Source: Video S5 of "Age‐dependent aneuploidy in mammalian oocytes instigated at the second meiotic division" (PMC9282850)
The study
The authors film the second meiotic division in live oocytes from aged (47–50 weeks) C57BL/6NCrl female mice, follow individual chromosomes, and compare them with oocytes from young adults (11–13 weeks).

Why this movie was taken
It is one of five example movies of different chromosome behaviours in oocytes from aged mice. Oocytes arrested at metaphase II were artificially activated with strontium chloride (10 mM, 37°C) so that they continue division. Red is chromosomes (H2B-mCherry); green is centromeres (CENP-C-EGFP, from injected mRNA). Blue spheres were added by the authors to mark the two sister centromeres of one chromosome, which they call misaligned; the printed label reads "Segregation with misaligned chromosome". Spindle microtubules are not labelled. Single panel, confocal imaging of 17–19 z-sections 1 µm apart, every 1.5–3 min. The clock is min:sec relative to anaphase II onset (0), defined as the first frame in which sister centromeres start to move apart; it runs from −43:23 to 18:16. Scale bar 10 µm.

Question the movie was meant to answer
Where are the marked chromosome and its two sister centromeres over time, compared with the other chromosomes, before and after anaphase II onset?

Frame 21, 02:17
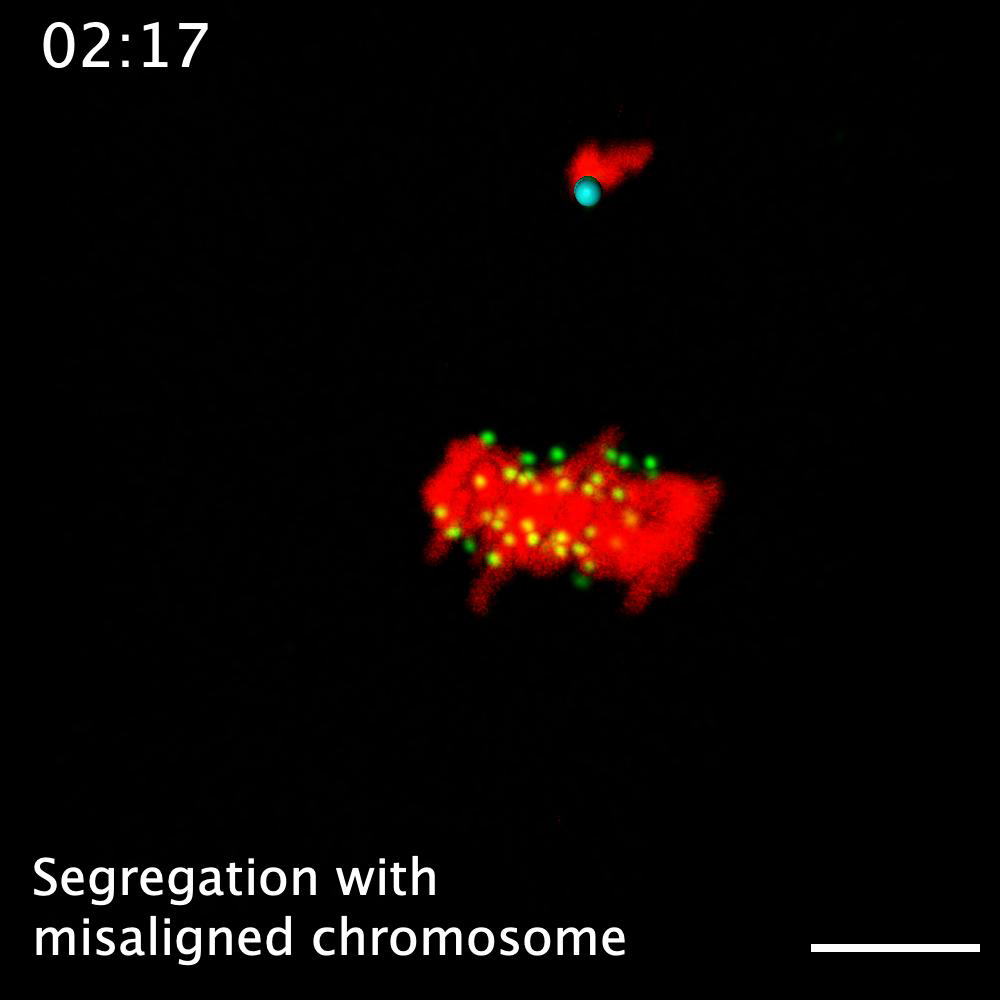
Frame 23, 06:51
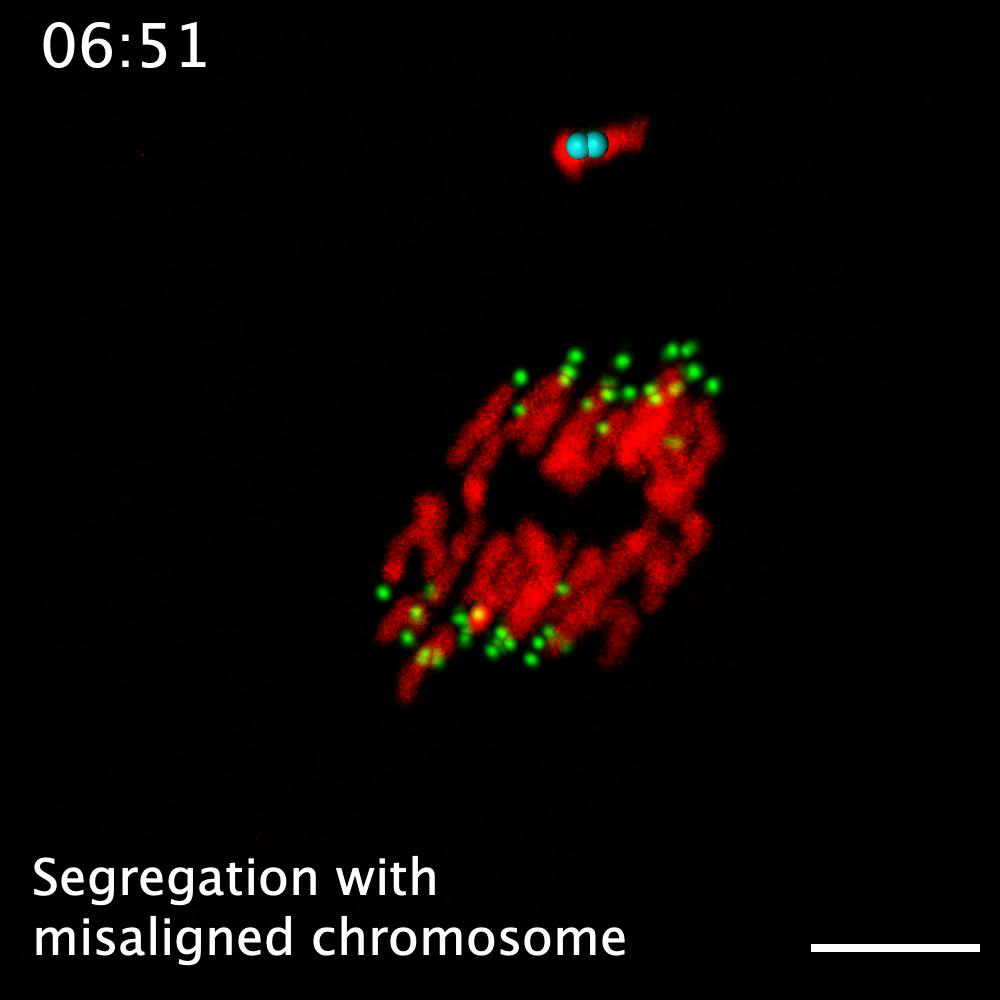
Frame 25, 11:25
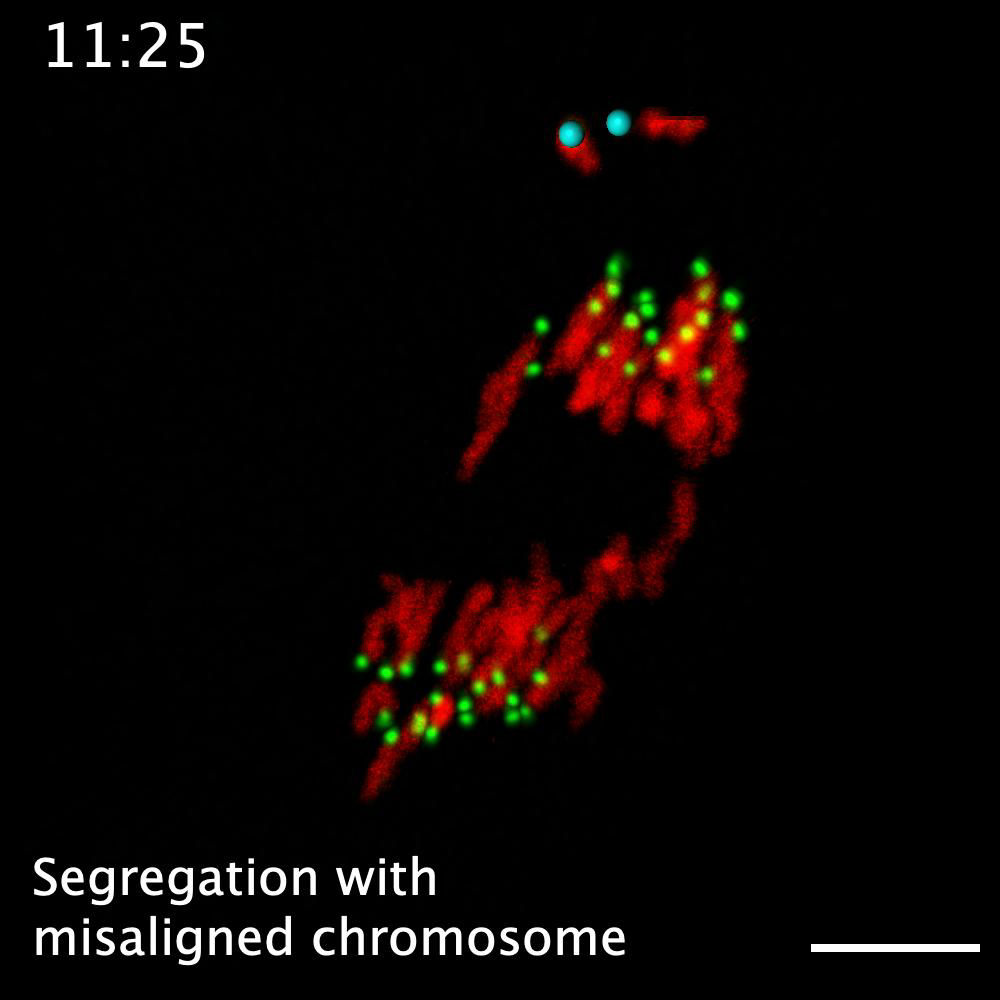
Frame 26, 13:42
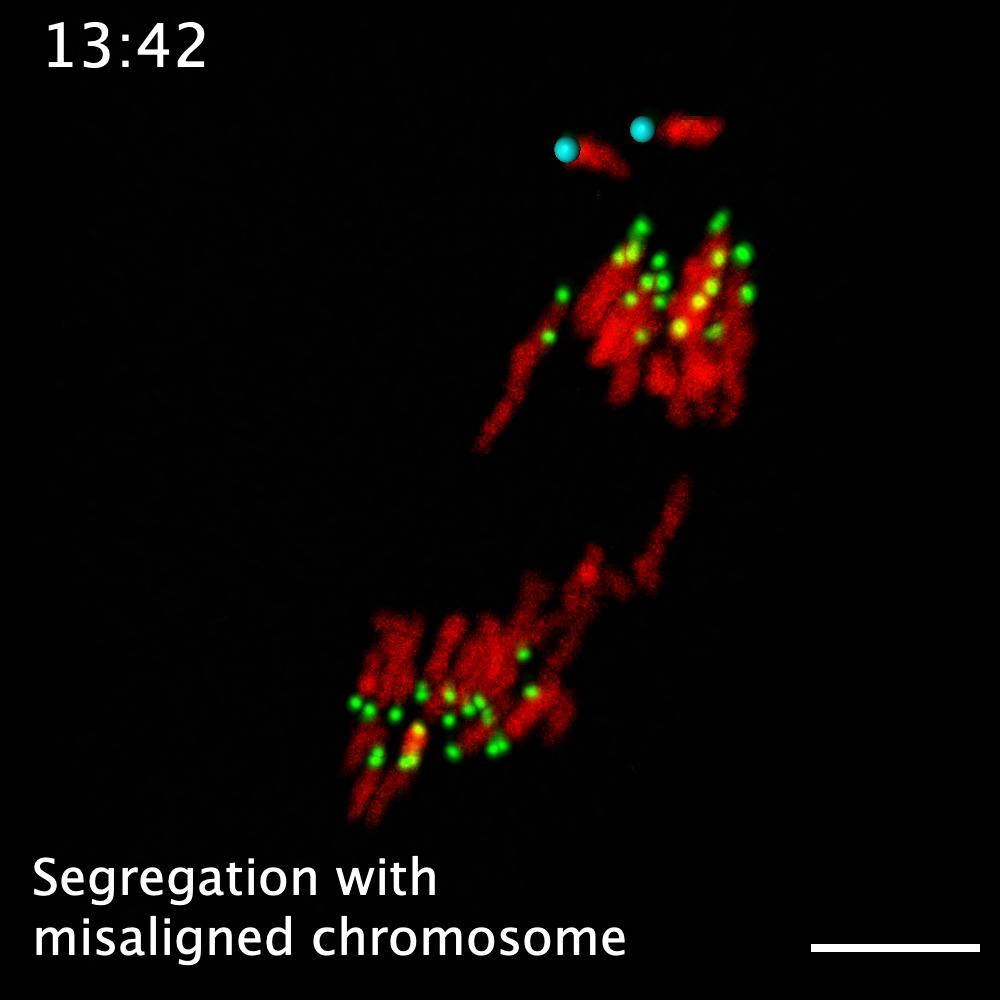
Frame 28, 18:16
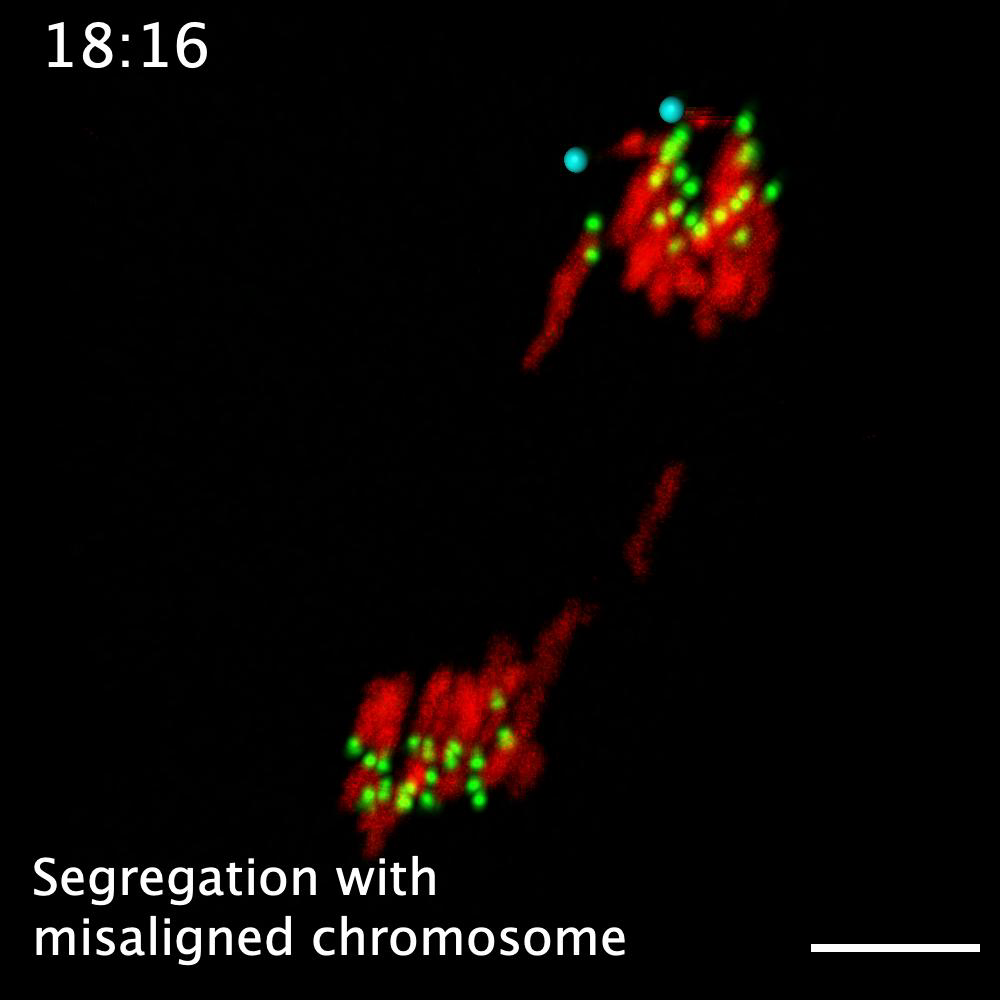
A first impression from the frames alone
A chromatin rod without visible CENP-C is left in the midzone, and its length fits poorly with a simple broken arm tip. Seen: at 9:08 a strand on one flank links the two sets. It loses contact with the nearer set by 11:25. It then loses contact with a tapering arm of the far set by about 15:59-18:16, leaving a straight rod of about 7 µm with no CENP-C spot. Rough measurement: the far set's trailing arm reaches about 7 µm from its nearest CENP-C spot, so arm plus rod is about 14 µm. A rod-like neighbour on the nearer set is only about 9 µm long. Inference: the rod is close to whole-chromatid size. It could be a stretched and broken arm, an arm still joined by an undetected thread, or a lagging chromatid whose CENP-C is out of the volume or too weak. A far-set count of 18-19 leaves room for one missing centromere. A centromere-free fragment would be a second, different error in the same egg, alongside the misaligned chromosome.

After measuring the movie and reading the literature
Centromere-free chromatin rod stranded in dividing egg
In one egg from an old mouse (1 of 5 movies), a strand joining the two separating chromosome sets loses visible contact first with one set and then with the other, leaving a piece of chromatin with no detectable centromere in the middle until filming ends; whether the DNA is really broken is untested.

When sister chromatids part at anaphase II, each should be drawn off by its centromere with its arm trailing. In this egg (1 of 5 movies) one flank does something else. At 9:08 a chromatin strand spans both sets. Its visible link to the upper set nearly vanishes by 11:25 and is gone at 13:42; its link to the lower set thins at 13:42, is almost gone at 15:59 and is absent in all five frames from 18:16 to 27:24, the end of the file. The rod stays near its place while the lower set and its trailing arm move away.

No test here can show that DNA is broken. H2B would miss a thin thread, the original stack is unavailable, and there is no damage, bridge or telomere marker. Cause and mechanism are untested.

The rod has no CENP-C spot: green peak 4-5, against 116-142 for the sets. At 9:08 and 11:25 I count 19 centromeres per set plus the marked two, the expected 40. Other frames give 37 to 42, an earlier detector fewer, and the detector is unstable in control movies, so the count is supportive only.

Controls weaken the claim. In normal Video S1 a strand is separate at two sampled times and not later. In Video S3 the arm of a genuine chromatid scores as centromere-free because its centromere lies apart. Neither shows five consecutive frames of separation with a widening gap. The rod also loses 63% of its integrated signal while nearby arms do not dim: it may be nearing the edge of the stack or decompacting.

I favour a released arm segment (about 45%), then a still-tethered arm (33%), then a chromatid with an unseen centromere (14%). The length argument should be dropped: the movie bar seems about 1.4-fold too generous, and rod and arm need not be one chromatid.

Figure 1b's right-hand aberrant image appears to be this oocyte, flipped, with the rod printed but not described. Scaled measurements match oocyte EXP4-09 in Table S1, which has three scored laggards, so the authors may have logged this chromosome as one. Figure 3 and the supplementary figure images were not viewed, only their legends. The nearest other paper opened, PMC6680117, had no match for fragments or bridges. Bridge rupture and acentric pieces are known elsewhere from abstracts only. What remains new is one unexplained case in mouse meiosis II.

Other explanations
1. Still-tethered arm, joined by a thread H2B does not show (about 33%). For: the strand in Video S1 that is separate at two sampled times and not later; marked centromeres sitting visibly apart from their chromatin in S3 and S5. Against: no following or rejoining by 27:24, with the gap growing to about 10 µm by the bar. A thread test needs the stack; not run.

2. Lagging whole chromatid with its centromere out of the volume, too weak, or far from its arm (about 14%). For: selective fading; the Video S3 false 'centromere-free' body; laggards are common, and this oocyte probably has three scored by the authors. Against: 19+19+2 = 40 at 9:08 and 11:25; no green peak on the rod.

3. Projection overlap, never attached (about 5%). For: projected image. Against: it emerges from the plate and joins both sets strongly in 6:51 and 9:08.

4. Debris or display artefact (about 3%). For: centromere-free bodies exist beside the polar body in Video S4. Against: no separate body before anaphase, no duplicated frames.

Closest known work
Opened: PMC9282850 (source): same oocyte, rod visible in Figure 1b, not described. PMC6680117 (EMBO Rep 2019, same group, young mouse MII; opened with a word search for fragment, bridge, acentric, chromosome arm, stretched, telomere: no match): the nearest other paper opened. Same: live anaphase II of mouse oocytes with lagging chromatids. Left as new: a centromere-free piece that stays in the midzone.

Seen only as abstract openings, not opened: PMC5813243 (53BP1 depletion, sister-chromatid rupture in HeLa/U2OS; closest mechanism, but mitotic and induced); PMC6226235 and PMC6316547 (DNA bridges that can break, mitotic); PMC13396663 (induced breaks in human embryos, acentric arms detach); PMC4207608 (topoisomerase II loss in fly female meiosis I). Because these were not read, the novelty call is provisional.

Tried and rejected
Missing centromere in the lower set: not supported at 9:08 and 11:25 (19/19 plus 2), though other frames scatter. Bleaching as cause of fading: rejected, neighbouring arms keep their brightness. Repeated frames: none. Length-based whole-chromatid argument: rejected. Video S1's separate strand as a repeat: rejected because it is not separate at 28:02. Integrated intensity as DNA content: not used, since red is saturated in a projected view. Arm shortening was seen by eye only; just the tip position was measured. Searches for oocyte bridges, acentric fragments and segmental aneuploidy gave no direct match.

